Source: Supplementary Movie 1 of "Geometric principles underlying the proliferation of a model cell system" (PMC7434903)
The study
The authors film Bacillus subtilis L-forms, variants that live without a cell wall in osmoprotective medium, with and without physical confinement, and examine their growth, chromosomes and division.

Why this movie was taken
It shows the unconfined condition. L-forms of strain 4740 (LR2 Pspac-dnaA ΩamyE::neo hbsU-gfp) are in liquid medium in a glass-bottomed dish at 30 °C, after gentle centrifugation to bring them onto the glass. Single panel: phase contrast (grey) overlaid with GFP (green). The GFP is fused to HU, a protein that binds DNA almost non-specifically, so green marks chromosomal DNA (nucleoids). The paper calls the thin threads seen on such cells fine tubes of membrane. One image every 5 min, 32 frames, so about 155 min if no frames were dropped; no clock is visible in the frames supplied. The related figure has a 5 µm scale bar; none is visible in the frames supplied. It is not stated whether inducer for Pspac-dnaA was present.

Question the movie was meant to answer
How do the shape of unconfined L-forms and the arrangement of their DNA change over time, and how well can they be followed?

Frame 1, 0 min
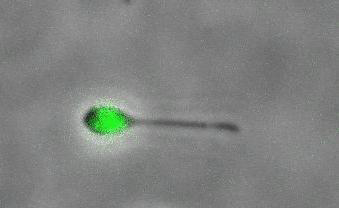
This Bacillus subtilis L-form has no peptidoglycan wall, so a flexible membrane holds in its cytoplasm and chromosomes while the osmoprotective medium keeps it from bursting. In walled cells the wall sets the rod shape and FtsZ-directed septation divides it. In other work, L-forms proliferate without FtsZ: membrane made in excess of what the volume needs lets the surface deform, extend tubes and pinch off irregular progeny. The movie asks what shape and chromosome arrangement such a cell adopts when nothing confines it. Replication initiation depends on Pspac-dnaA here, but the inducer state is not given.

At the start, the cell keeps nearly all its volume in one ovoid body, which tapers at one end into a fine membrane tube several times longer than the body is wide. That form suggests surplus surface, since a sphere would enclose the same volume with less membrane. HU-GFP shows the DNA as a single mass filling most of the body, leaving a DNA-poor cap at the end opposite the tube; the strong signal would hide any separate nucleoids within it. The tube shows no detectable DNA, although its far end is slightly thicker, perhaps holding a little cytoplasm. Whether the tube is growing, or left from an earlier division or from shear during centrifugation, one frame cannot tell.

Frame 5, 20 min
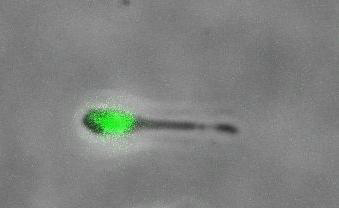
The L-form is shifting cytoplasm from its body into the tube while its total length barely changes. The body lengthens toward the tube and slims slightly, and the neck, still thread-thin at 10 min, is thicker and darker in phase by 15-20 min, as expected if dense cytoplasm is entering it. A focus change could add to the darkening, but hardly accounts for the body's elongation. Since the tip stays put, the tube is being filled rather than extended, and may be stuck to the glass there.

The tip, which was already wider than the tube and set off by a short thin stretch at the start, darkens as that stretch fades. This supports the earlier guess that it holds cytoplasm and is becoming a bead. Tension in a fluid membrane can bead a tube this way, without division proteins, but a continuous connection probably remains.

HU-GFP shows the DNA moving with the body toward the neck, leaving a larger DNA-poor region at the opposite end. Bulk cytoplasmic flow could carry it; no separate nucleoids are resolved, and none has detectably entered the tube.

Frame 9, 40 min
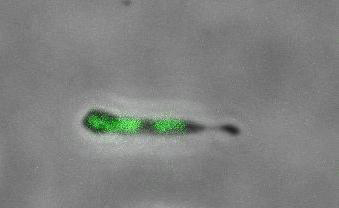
The L-form has redistributed its volume from an ovoid body into an almost rod-like cell, carrying DNA into what had been tube. Little changed until 25 min. By 30 min the body had drawn out into a taper with HU-GFP extending along it, and by 40 min much of the former tube was about two-thirds as wide as the rear body. The ends barely moved, and the volume estimated from the cell's outline at 40 min is close to that at the start, so this is mainly flow within an existing membrane outline; growth may contribute but isn't needed to explain it.

As the cell narrowed, the DNA resolved into separate masses. A DNA-poor gap opened by 35 min and widened by 40 min, leaving a longer, two-lobed mass behind and a compact one ahead. Probably several chromosomes were already present but overlapped, and the narrow shape lined them up; active segregation could also contribute. The membrane shows no clear constriction at the gap, so this is not yet division.

The thread before the DNA-free tip bead has thinned, but a faint connection remains.

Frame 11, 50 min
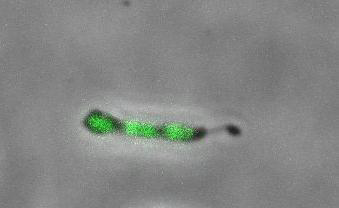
The L-form is changing from a nearly even rod into a chain of lobes, each holding its own DNA mass. The two-lobed HU-GFP mass had begun to part by 45 min, and by 50 min a clear DNA-poor gap separates its halves, making three masses in a row. The cell narrows at this new gap and slightly at the older one, so the outline now begins to follow the DNA. Bulky nucleoids may keep the membrane wide around them while surplus membrane pinches between, much like pearling of a fluid tube; alternatively, the narrowing may push the DNA apart. FtsZ isn't labelled, so its part can't be judged.

The middle mass moved tipward and the older gap shrank between 45 and 50 min, so these gaps are not fixed division sites.

The body's tapered front has rounded up, sharpening its boundary with the thread, and the tip bead is more compact. The thread still links them, and no separation is visible.

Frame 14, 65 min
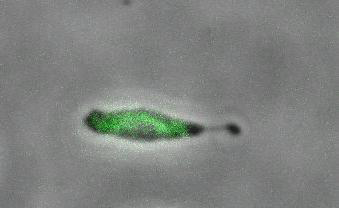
The L-form has lost its pearled outline, so the lobes were probably connected parts of one cell, not daughters in the making. The middle stayed thin at 55 min, its DNA drawn into two small clumps with a wider gap ahead. By 60 min it had widened and the gaps had mostly closed; by 65 min the cell was a spindle, broadest across its formerly thin middle. The middle nearly doubled in width within 10 min, yet it became paler in phase while the two ends thinned only a little. Some cytoplasm probably flowed back through necks with no septum, but the middle must also have flattened, or turned a broader face toward the view; growth is too slow to explain so fast a widening.

HU-GFP now forms one arched band along one flank, with a DNA-poor pocket of cytoplasm beside it. The chromosomes probably lie overlapped rather than fused. That their spacing closes as the cell broadens fits the idea that narrowness lined them up, although a change in viewing angle could superimpose them and active segregation isn't excluded.

The thread and DNA-free bead persist, still apparently attached.

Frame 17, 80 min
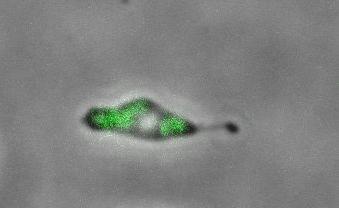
The L-form is developing a low-density compartment in its middle, probably a vesicle of medium enclosed by surplus membrane folding inward. A grey patch at 70 min becomes a rounded, phase-bright area by 75 min and is larger and sharper by 80 min, with the cell bulging around it. Brightness close to that of the medium suggests fluid rather than cytoplasm. In other work, L-forms with excess membrane form such internal vesicles. A deep dimple, or cell arms curling around a hole, could look the same, and no entry event is resolved. The DNA-poor pocket noted at 65 min may have been its beginning rather than plain cytoplasm.

The HU-GFP band splits here by 70 min, leaving a larger mass behind, reaching into one flank bulge, and a compact one ahead. The compartment probably displaces the chromosomes, but dark rims of cytoplasm still join both sides, so this isn't division. A waist near the rear at 75 min has largely relaxed by 80 min. The thread and bead remain attached.

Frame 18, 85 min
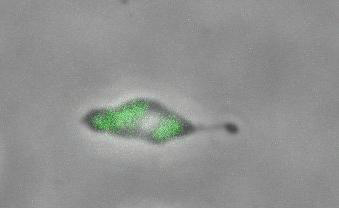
The L-form keeps and enlarges its pale central compartment while its chromosomes shift around it. The compartment stays in place for a third consecutive frame and is wider than at 80 min, which favours a lasting structure over a passing dimple, although a vesicle still can't be told from a fold or a hole between cell arms. Cell, bead and background have all lost contrast by the same proportion without losing sharpness, so this paling is a change in image brightness and says nothing about cytoplasmic density.

The forward HU-GFP mass has moved back from the front taper and sideways into the flank bulge beside the compartment, leaving DNA-poor cytoplasm at the front. The rear mass still reaches into the bulge on the opposite flank, so the two masses now sit diagonally across the compartment. DNA probably collects where the cell is widest, either carried by cytoplasm or because bulky nucleoids fit best there; the bulky DNA might equally help push the flank out. No constriction forms between the masses, and the thread and bead remain attached.

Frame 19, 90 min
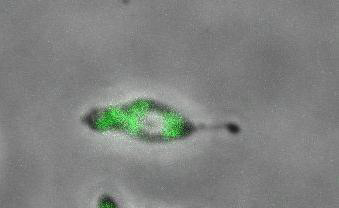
The L-form's central compartment now looks like a rounded inclusion with chromosomes packed around it. It has kept enlarging and is nearly circular, with dark cytoplasm continuous along both flanks, which favours an internal vesicle over an open fold, although a hole between two cell arms would look similar. Fluid entering the compartment, or the cell arms spreading farther apart around a hole, could produce this steady increase.

HU-GFP no longer sits diagonally: the forward mass has spread across the cell on the tube side, and the rear DNA curves along the compartment's opposite edge. The vesicle, if it is one, probably excludes DNA and leaves only thin cytoplasmic rims beside it. The rear DNA also bends into lobes where a shallow waist has returned, but it stays continuous there, so no division is evident.

The thread still holds the bead. A second HU-GFP-containing L-form has appeared at the edge of view, probably drifting in, a reminder that unconfined cells can move freely.

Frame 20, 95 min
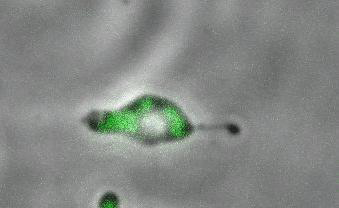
The L-form is swelling around its central compartment, so it now has a broad middle and a slimmer rear arm. Both flanks bulge farther out while the ends and the thread-held bead stay put. The compartment is brighter and longer along the cell, while the area of dark cytoplasm has hardly changed, so its enlargement can account for much of the bulge. Some cytoplasm probably also moved in from the narrowing rear; growth isn't needed. A pale interior ringed by dark cytoplasm keeps an internal vesicle plausible, although a hole between spreading cell arms would enlarge in the same way, and an out-of-focus object passing nearby alters the phase contrast and may exaggerate the change.

HU-GFP fits this new outline: the lobed rear DNA has smoothed into one band filling the arm, with a thin extension into one flank, and the forward DNA curves as a crescent along the compartment's tube-side edge. The compartment probably acts as an obstacle that DNA wraps around. The rear waist noted at 90 min has become the slim arm, without a septum or break in the DNA, so it was not a committed division site.

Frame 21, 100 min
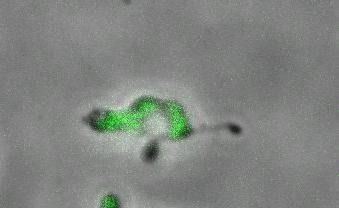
The L-form has probably pushed out a DNA-free bleb from one flank, collecting there the cytoplasm that had formed the rim beside its central compartment. A dense, rounded body now hangs just outside where that flank bulged at 95 min, while the dark rim itself has thinned to a faint trace. This match in place and the apparent short neck favour an outgrowth, although a small cell or fragment could have drifted in during the 5 min gap. Surplus membrane and a thin, DNA-poor rim would make such budding easy, and the bleb resembles the tip bead in lacking HU-GFP. It isn't visibly separated.

With that rim nearly gone, the compartment is duller and poorly bounded on this side. That weakens the case for a sealed internal vesicle and makes a pocket or hole between cell arms more plausible.

More HU-GFP now fills the opposite flank, and the forward crescent is longer, so the chromosomes nearly arch around the compartment through the remaining thick cytoplasm. The thread and bead persist.

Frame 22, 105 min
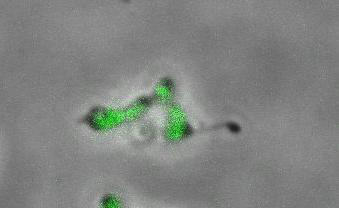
The L-form has opened into two arms joined at a bend, and its surface is again pinching between DNA masses. The pale centre now appears open to the medium on the side where the rim had faded. This favours a pocket between arms, or a vesicle that broke through, although a thin or out-of-focus rim could still close it.

Cytoplasm and DNA have pushed out at the bend into a new lobe. HU-GFP shows one mass there, a second in the front arm and a third along the rear arm. A thin neck with a small dense, DNA-poor node links the rear arm to the lobe, while the lobe and front arm still touch. This resembles the reversible pearling at 50 min, so it isn't yet division.

The dense bleb has gone, and a faint ring lies nearer the cell. The bleb may have lysed to a ghost, or drifted away or out of focus; the ring could also be a vesicle remnant. The tip bead stays dense and tethered.

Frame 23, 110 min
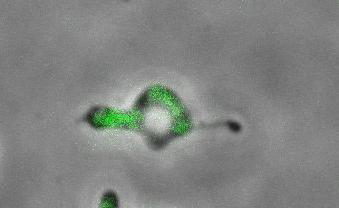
The L-form has closed up again around its pale centre, drawing the pearled bend back into a continuous arch. The lobe and front arm have merged their HU-GFP into one curved band, and the thin neck to the rear arm has thickened into dense, DNA-poor cytoplasm. Cytoplasm probably flowed back through necks that had never sealed, so these three masses were not separate daughters either.

On the formerly open side, a dense, DNA-free lobe and rim now bridge the front arm toward the rear arm, though the rear link is faint. The lobe lies near where the dense bleb hung at 100 min and within about one arm's width of the faint ring seen at 105 min. It may therefore be the bleb drawn back in, or brought back into focus, which argues against its lysis. The pale centre is now round, larger than at 95 min and almost fully enclosed, so a vesicle remains possible, although arms curling around medium would look similar. The bead remains tethered.

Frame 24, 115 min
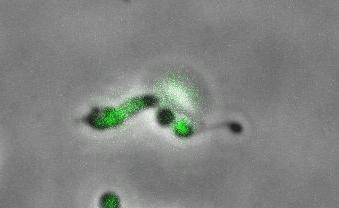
The L-form's forward half has broken up into a string of lobes, and one DNA-carrying part has probably swung up out of focus. Where the arch was, there is now a pale, diffuse patch of HU-GFP inside a broad, faint ring. Its blur, beside sharp neighbours, fits a lobe lifted off the glass; lysis with spreading DNA would look similar. Unconfined cells are hard to follow for this reason.

The front end of the HU-GFP band stayed in place, as a compact mass in a small rounded body beside the thread. Next to it sits a dense ball with little or no HU-GFP, probably the DNA-poor lobe drawn in and rounded by membrane tension. The rear arm keeps its DNA and ends in the DNA-poor cytoplasm that had linked it to the arch. Pinching has therefore distributed DNA unequally, but connections outside the focal plane could remain, so division isn't established.

The ring around the pale centre has opened, again favouring a pocket between arms, although a vesicle could have burst or lifted away. The thread and bead persist.

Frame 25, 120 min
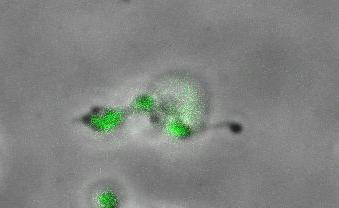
The L-form's rear arm has pearled, splitting its continuous HU-GFP band into a large mass at the rear and a smaller one in a rounded lobe, with only a faint, thin neck between them. That lobe occupies the arm's formerly DNA-poor end, so DNA probably moved in with cytoplasm as the neck narrowed behind it. Surplus membrane and tension could do this within 5 min, without growth. Earlier necks like this reopened, so separation isn't established.

The dense DNA-free ball is no longer distinct; smaller, paler patches now lie between the new lobe and the front body. Its contents may have flowed into its neighbours, or it may have deformed or left focus. The front body looks larger, which either cytoplasmic inflow or tilting could explain.

The diffuse HU-GFP persists, now skewed toward the tube side within a rounder, clearer outline. This favours a raised, out-of-focus lobe over lysis, since released DNA would probably disperse. The bead remains sharp and tethered.

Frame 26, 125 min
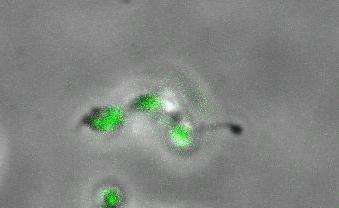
The L-form's pearled lobes are rounding and probably swinging away from the glass, while its rear arm and tip bead stay in focus. The front body, compact and dark at 120 min, has shifted slightly outward and become a sphere with a phase-bright centre and dark ring. With the bead still sharp, this fits local lifting rather than a whole-field focus change, although dilution of its cytoplasm could contribute.

The broad, diffuse HU-GFP patch has faded to weak traces near its outer edge. That lobe may have risen farther or emptied into its neighbours, but dispersal of DNA after lysis would look similar, so the case against lysis at 120 min is weaker.

The middle lobe has lengthened and gained dense cytoplasm toward the rear arm, probably by inflow. A very bright spot now beside it may be a small raised lobe or vesicle. HU-GFP remains split into three main masses, but fine or out-of-focus necks prevent calling them daughters. The thread still holds the bead, though its junction with the front body is unclear.

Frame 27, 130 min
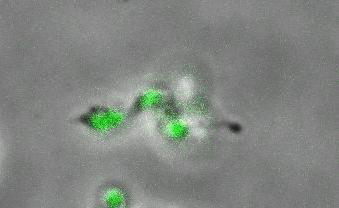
The L-form's pearled lobes are linking up again, so the three main DNA masses still appear to share one cell. Dense cytoplasm now bridges the middle lobe to the rear arm, where only a faint neck was visible at 125 min, and another dark stretch runs from that lobe toward the front body. Cytoplasm probably flowed back through unsealed necks, although a link tilting into focus would look similar. HU-GFP stays as separate masses, so the bridges are DNA-poor and the chromosomes haven't merged.

The front body has moved slightly toward the middle lobe and lost its dark ring and bright centre, which suggests it settled back toward the glass and argues against diluted cytoplasm.

The faint HU-GFP has drawn into a weak patch nearer the chain, beside the bright spot, which has moved outward and softened. DNA released by lysis would more likely keep dispersing, so a raised lobe is again favoured, weakly. The bead persists, but its thread can't be traced clearly to the front body.

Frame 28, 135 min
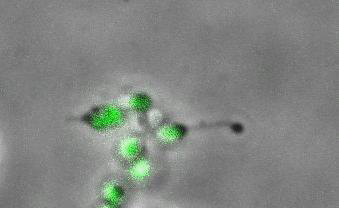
The L-form's chain has pearled again into compact lobes. The dense bridge that reached the middle lobe from the rear arm has gone, leaving a pale gap. Its cytoplasm probably drained into that lobe, now rounder and darker, although the bridge could have tilted out of focus. A dark stalk runs from the lobe toward the front body, so a link may persist there.

The front body has gathered DNA-free cytoplasm into a cap facing the tube, whose thread can again be traced from the cap to the bead. The tether had therefore only been hard to see at 125-130 min.

Two more HU-GFP-containing bodies now lie between this chain and the neighbouring L-form. They are probably parts of this cell. The faint raised patch has vanished and the front body has lost about half its HU-GFP, so the rest of the chain is about a third dimmer than at 130 min; with the two bodies added, the total is almost unchanged. The neighbour's HU-GFP has not fallen either. A raised lobe probably swung down beside the chain while the front body passed DNA into another lobe. Bodies drifting in remain possible, because defocus also changes the measured signal, so they can't be counted as progeny.

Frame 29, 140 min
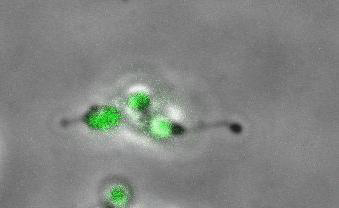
The L-form's chain is drawing together again, and the two HU-GFP-containing bodies beside it are no longer seen as separate bodies. They have probably rejoined or swung over the chain: its HU-GFP regains most of the third it had lost at 135 min, and the front body's DNA is again larger, as if one body had come to lie on it. A broad halo with faint, diffuse HU-GFP around the chain fits other parts raised above the glass. The neighbour has moved and lost focus too, but shows no gain in HU-GFP that would suggest it took the bodies back. Their departure by drift or lysis is not excluded, and they still can't be counted as progeny.

The front body's DNA lies nearer the middle lobe, leaving the dense, DNA-free cap more sharply set off on the tube side. A dark stalk still runs between these two lobes, probably a cytoplasmic link.

The rear arm has rounded its tapered end, and its short, faint thread now carries a small DNA-free bead. Cytoplasm probably entered a pre-existing tube there, much as at the other tip, though better focus could contribute. The original bead remains tethered.

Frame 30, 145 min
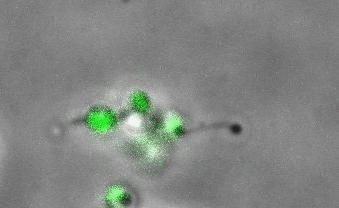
The L-form's rear arm has finished rounding into a near-sphere packed with HU-GFP, and a dark, DNA-poor stalk now leads from it toward the middle lobe. The stalk crosses the pale gap seen at 135 min, so a connection there had probably thinned or left focus rather than severed. Membrane tension would round each lobe while surplus membrane remains as necks.

A diffuse HU-GFP patch with a bright centre has gathered on the side facing the neighbouring cell, where the two bodies lay at 135 min. DNA released by lysis should not regather, so this favours a raised lobe, probably tethered and swinging, although a returning drifter is possible.

At the front body, HU-GFP now overlaps the dense cap, which appears smaller; DNA may have entered it, or the body may have tilted. The rear bead has moved outward and become a pale ring, probably lifting off the glass, while the original bead stays sharp and tethered. Progeny still can't be counted.

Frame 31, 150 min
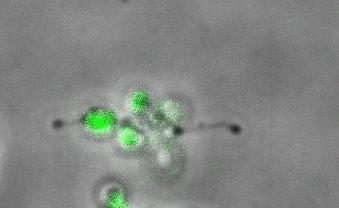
The L-form has become a cluster of DNA-carrying lobes at different heights, and some exchange places in focus within 5 min. A compact HU-GFP mass now lies beside the rear arm, near where a phase-bright spot sat at 145 min. It is probably a raised lobe that has swung down, perhaps from the diffuse patch, which has moved outward and weakened; a drifting cell is possible. A dense, DNA-poor node lies between it and the rear arm, probably part of the stalk, now unclear toward the middle lobe.

The front body has swung away from its cap: its HU-GFP is now faint and blurred inside a broad ring, while the cap stays on the thread as a dense, DNA-free node. DNA hadn't lastingly entered the cap, so the overlap at 145 min was probably tilt.

The rear bead is dark and sharp again, supporting lifting rather than emptying, and the rear arm tapers toward it. Because it has just come back from out of focus, it is a poor candidate for an anchor; the original bead, dark and sharp throughout, is the better one. Hidden necks still prevent counting progeny.

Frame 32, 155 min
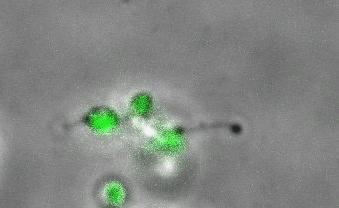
The L-form's lobes are still trading places in focus, and the movie ends without a demonstrable division. A large HU-GFP mass now lies against the dense, DNA-free cap, on the side away from where the blurred front body hung at 150 min. The front body may have swung around the cap, the raised lobe may have come down, or both may overlap there, since the mass is larger than the front body was before. The compact mass beside the rear arm is no longer distinct, possibly becoming the phase-bright streak nearby or joining that large mass, so identities can't be carried across 5 min.

The middle lobe is rounder and darker, and a faint stalk joins it to the rear arm, which favours a persistent link. The rear bead has again become a faint ring, lifting once more, while the original bead stays put.

Over 155 min, one DNA mass became at least three, in lobes that repeatedly pinched and seemed to rejoin. Surplus fluid membrane probably drives this. HU-GFP has risen in the in-focus rear lobe since it separated at 120 min, which is compatible with growth, but rounding and image scaling could do the same, so without confinement neither growth nor progeny can be counted reliably.

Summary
Without a wall, this *B. subtilis* L-form is shaped by a fluid membrane, probably with more surface than its volume needs, so cytoplasm and DNA can be redistributed within minutes. At 0 min, one ovoid body held a single unresolved HU-GFP mass and trailed a DNA-free tube. By 40 min, cytoplasm and DNA had filled much of the tube at nearly constant estimated volume, and by 50 min the rod-like cell had pearled around three DNA masses. By 65 min it was a broad, paler spindle with one DNA band, so those necks had probably not sealed. A pale central compartment, either a vesicle or a pocket between arms, appeared at 70-80 min and kept enlarging to 95 min with DNA arranged around it. The cell opened into pinched arms at 105 min, rejoined at 110 min, then broke into lobes from 115 min. Links seemed to reappear at 130 min. From then on, lobes moved in and out of focus, and at 155 min several DNA-carrying lobes remained, some visibly linked, with no demonstrable division.

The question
The movie answers this partly. Shape changes from ovoid (0 min) to rod (40 min), spindle (65 min), arms (105 min) and lobed cluster (130-155 min). DNA goes from one apparent mass to three, back to one band, then to several separate masses, largely following the cell's shape. Tracking is good until about 95 min and becomes ambiguous from 100 min, when a bleb may have budded or drifted in. It fails for lineage from 115 min, as lobes leave focus. Two bodies that appeared beside the chain at 135 min probably belonged to it, because total HU-GFP hardly changed as they came and went. The authors' legend says these L-forms grew and divided in multiple directions; growth is plausible here, but growth, chromosome number and progeny can't be measured, since tilt, defocus and changing image scaling all alter area and signal. It is one cell, with unknown inducer state.

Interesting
1. DNA masses separate when the cell narrows (40-50 min) and overlap when it broadens (65 min). Geometry may line up chromosomes that are already separate; in the paper's narrow-channel movie, nucleoids likewise form single files. Confidence is moderate, since the broadening may partly be flattening or a change of viewing angle, and active segregation isn't excluded. Label origins, squeeze and release cells in channels, and compare segregation mutants.

2. The tip bead darkens over the first 45 min, then keeps dense, DNA-free cytoplasm through 155 min while the body rearranges, creeping outward by less than its own width. It may be an adhesion point, and a source of DNA-less fragments if its thread breaks. Its persistence is clear, but adhesion is a guess. Use gentle flow with interference reflection microscopy, and photobleach cytoplasmic fluorescent protein in the bead to test continuity.

3. DNA wraps around the pale compartment as it enlarges (80-95 min), which could therefore steer chromosome placement and perhaps later splitting into arms. Confidence is low, because vesicle and pocket look alike and DNA may simply follow the remaining cytoplasm. In *Listeria* L-forms, large internal vesicles hold extracellular fluid and no DNA (PMC5123018). Combine a membrane dye, a membrane-impermeant dye in the medium and rapid 3D imaging.

